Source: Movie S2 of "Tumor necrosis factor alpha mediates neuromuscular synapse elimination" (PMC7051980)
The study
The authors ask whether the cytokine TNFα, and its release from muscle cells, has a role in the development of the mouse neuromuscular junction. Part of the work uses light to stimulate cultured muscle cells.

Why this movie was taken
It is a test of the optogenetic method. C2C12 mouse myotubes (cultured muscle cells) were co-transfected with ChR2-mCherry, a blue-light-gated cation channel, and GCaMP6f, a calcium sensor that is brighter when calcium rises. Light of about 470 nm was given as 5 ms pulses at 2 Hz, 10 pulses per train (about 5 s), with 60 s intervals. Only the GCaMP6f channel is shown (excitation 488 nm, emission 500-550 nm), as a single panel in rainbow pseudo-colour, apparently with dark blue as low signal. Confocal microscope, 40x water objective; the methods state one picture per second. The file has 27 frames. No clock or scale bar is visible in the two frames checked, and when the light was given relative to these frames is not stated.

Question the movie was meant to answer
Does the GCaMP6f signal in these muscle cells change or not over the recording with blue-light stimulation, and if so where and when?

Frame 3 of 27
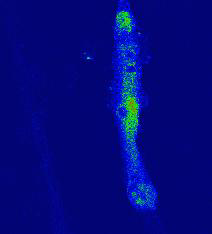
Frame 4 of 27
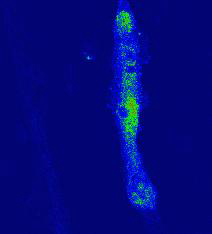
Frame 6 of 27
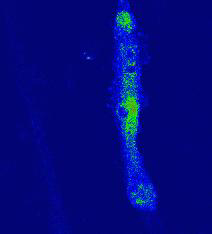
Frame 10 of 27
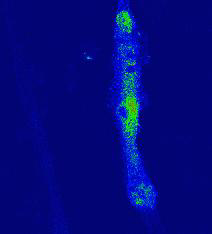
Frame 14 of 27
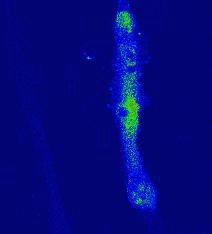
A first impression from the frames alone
One step with almost no decay after the train has ended. Frames: the signal is raised in frame 3 and loses only about 3-4% by frame 27 (measured in the notes), with no second rise. Established: ChR2 current ends within tens of milliseconds of a pulse in these cells, SERCA normally removes released calcium, and GCaMP6f releases calcium quickly in vitro. Inference: an ordinary pulse-driven transient should fall visibly. A lasting leak or photodamage, a saturated sensor, or an irreversible fluorescence change would each give a plateau.

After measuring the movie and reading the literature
Lasting calcium signal may be converted mCherry
After blue light, the green "calcium" signal in one cultured muscle cell jumps once and stays up, and it does so only where the red mCherry tag was bleached and in proportion to that tag, so much of it is probably an optical by-product of the tag and not lasting calcium.

The deciding control, ChR2-mCherry alone viewed in green, does not exist in what was available, and the paper reports that YFP cells with ChR2-mCherry showed no green rise. What follows must be read with that in mind.

A muscle cell made to fire should show calcium that rises, spreads and is pumped away. The first reader noticed that the GCaMP6f signal here does not fall. In this one cell that is correct: the lit stretch goes from 18 to 43 between frames 2 and 3 and is 42 at frame 27, unclipped and without drift.

Movie S1 shows the ChR2-mCherry tag in the same cell. It falls from 67 to 22 in the same interval and then stays flat. Both changes fade out together across the edge of the lit area. Inside it, the green rise follows where mCherry was (71% of the variance) better than where GCaMP was (44%); where the red display is not near its ceiling the contrast is 56% to 6%. With the near-ceiling blocks included, the map of mCherry loss does worse than GCaMP (33%), which weakens S2 taken alone.

The second pair, S3/S4, is cleaner. TNFα-pHluorin does not sense calcium, yet its signal also steps and stays. In the lit core mCherry loss explains 83% of the rise and the reporter's own pattern 43%, with nothing positive left for the reporter once loss is counted. At equal starting mCherry the rise is 0.15 where bleaching was slight and 15.5 where strong. Fig. 1f plots the same flat plateau as a mean of 25 cells.

Published C2C12 work found that lighting a small patch of ChR2 raised calcium through the whole cell within 25 ms. Here the unlit tail stays flat.

What is seen, in 2 of 2 cells, is a permanent green step tied to bleached mCherry. The cause is inferred: most simply, a green product of mCherry. Release from quenching is less likely, since the product of reporter and mCherry loss fits worse in S4 (44%) and in unsaturated S2 blocks (22%), though better in the whole S2 core. Of the reader's three options, an irreversible fluorescence change is favoured over leak, damage or saturation. A smaller true calcium or secretion signal beneath it is not excluded, and slight dimming of unlit areas is unexplained.

Fig. S2, with the averaged curves and controls, could not be opened. The nearest opened paper is the Hoechst artefact, where a converted dye imitates a green reporter at the lit site. The ChR2-mCherry case was not found in the searches, but the kind of artefact is known.

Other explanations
1. Real sustained calcium (ChR2 leak, failed reuptake), about 15% as main cause of the S2 step. For: intended effect, GCaMP6f senses calcium, YFP control. Against: ends at the bleached edge for 25 frames; light dose times pre-light sensor explains only 17% of the lit-core pattern; same pattern with a non-calcium reporter. For S4 the equivalent is true local TNFα release, which would have to mirror mCherry loss.
2. Photodamage or leaky membrane, under 5%. Flat, immediate, sharp-edged. No dye test.
3. Saturated sensor or detector, under 5%. Maximum 188 of 255; F/F0 varies 1.7-3.3. Sensor saturation cannot explain pHluorin.
4. Release of FRET quenching by mCherry, about 5-10%. It should scale with reporter times mCherry loss. In S4 lit core this product explains 44% against 83% for loss alone. In S2 lit core the product does better than loss (51% against 33%), but in unsaturated blocks worse (22% against 55%). The proteins are not linked, and the 3.4-fold local rise would need about 70% prior quenching.
5. Focus change or channel swap, under 3%. Shift at most 0.2 px; the unlit tail is bright in red (25) and dark in green (3) after light.
6. Blue light brightening pHluorin or GCaMP itself, low: the paper reports none with RFP + TNFα-pHluorin, and the rise does not follow reporter amount.

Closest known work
Nearest in logic, PMC6392149 (opened, passages): laser-converted Hoechst gives a false green GFP-like gain confined to the lit site; without Hoechst there is none. Same: lit-area green gain from another fluorophore taken for biology. Different: Hoechst and near-UV, not mCherry and blue light. Left as new: the case of ChR2-mCherry with GCaMP6f and pHluorin.
PMC5593883 (opened, passages): ChR2-GFP in C2C12 myotubes with Rhod-2; 30-70 ms current, calcium across the whole cell in under 25 ms, repeated transients at 1 Hz but summation to a high level at faster rates.
PMC4575167 (opened, passages): blue-green light turns GCaMP green to red; opposite direction.
PMC11543600 (abstract): photoconversion artefacts of dyes in confocal/STED.
PMC13034455 (abstract): mCherry dark states and bleaching.
PMC13167472 (abstract): blue-light photoswitching troubles red calcium sensors.
No result in 9 searches described a green ChR2-mCherry product mimicking these signals. Red-to-green conversion of some red proteins is recalled only; the source tried was not in the collection.

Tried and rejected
Drift, focus, repeated frames, clipping, background change: none explains the step. Channel swap between S1 and S2: rejected by the unlit tail. Cell-shape overlap: shifted maps and matched-mCherry tests. FRET, light-dose calcium and photoproduct models compared in blocks with pre-light reporter reliability 0.82-0.97. Debris beside the cell gains little (6 to 9-11) and is not leaned on. S1 red is posterised near 100, so results with and without bright blocks are both given.

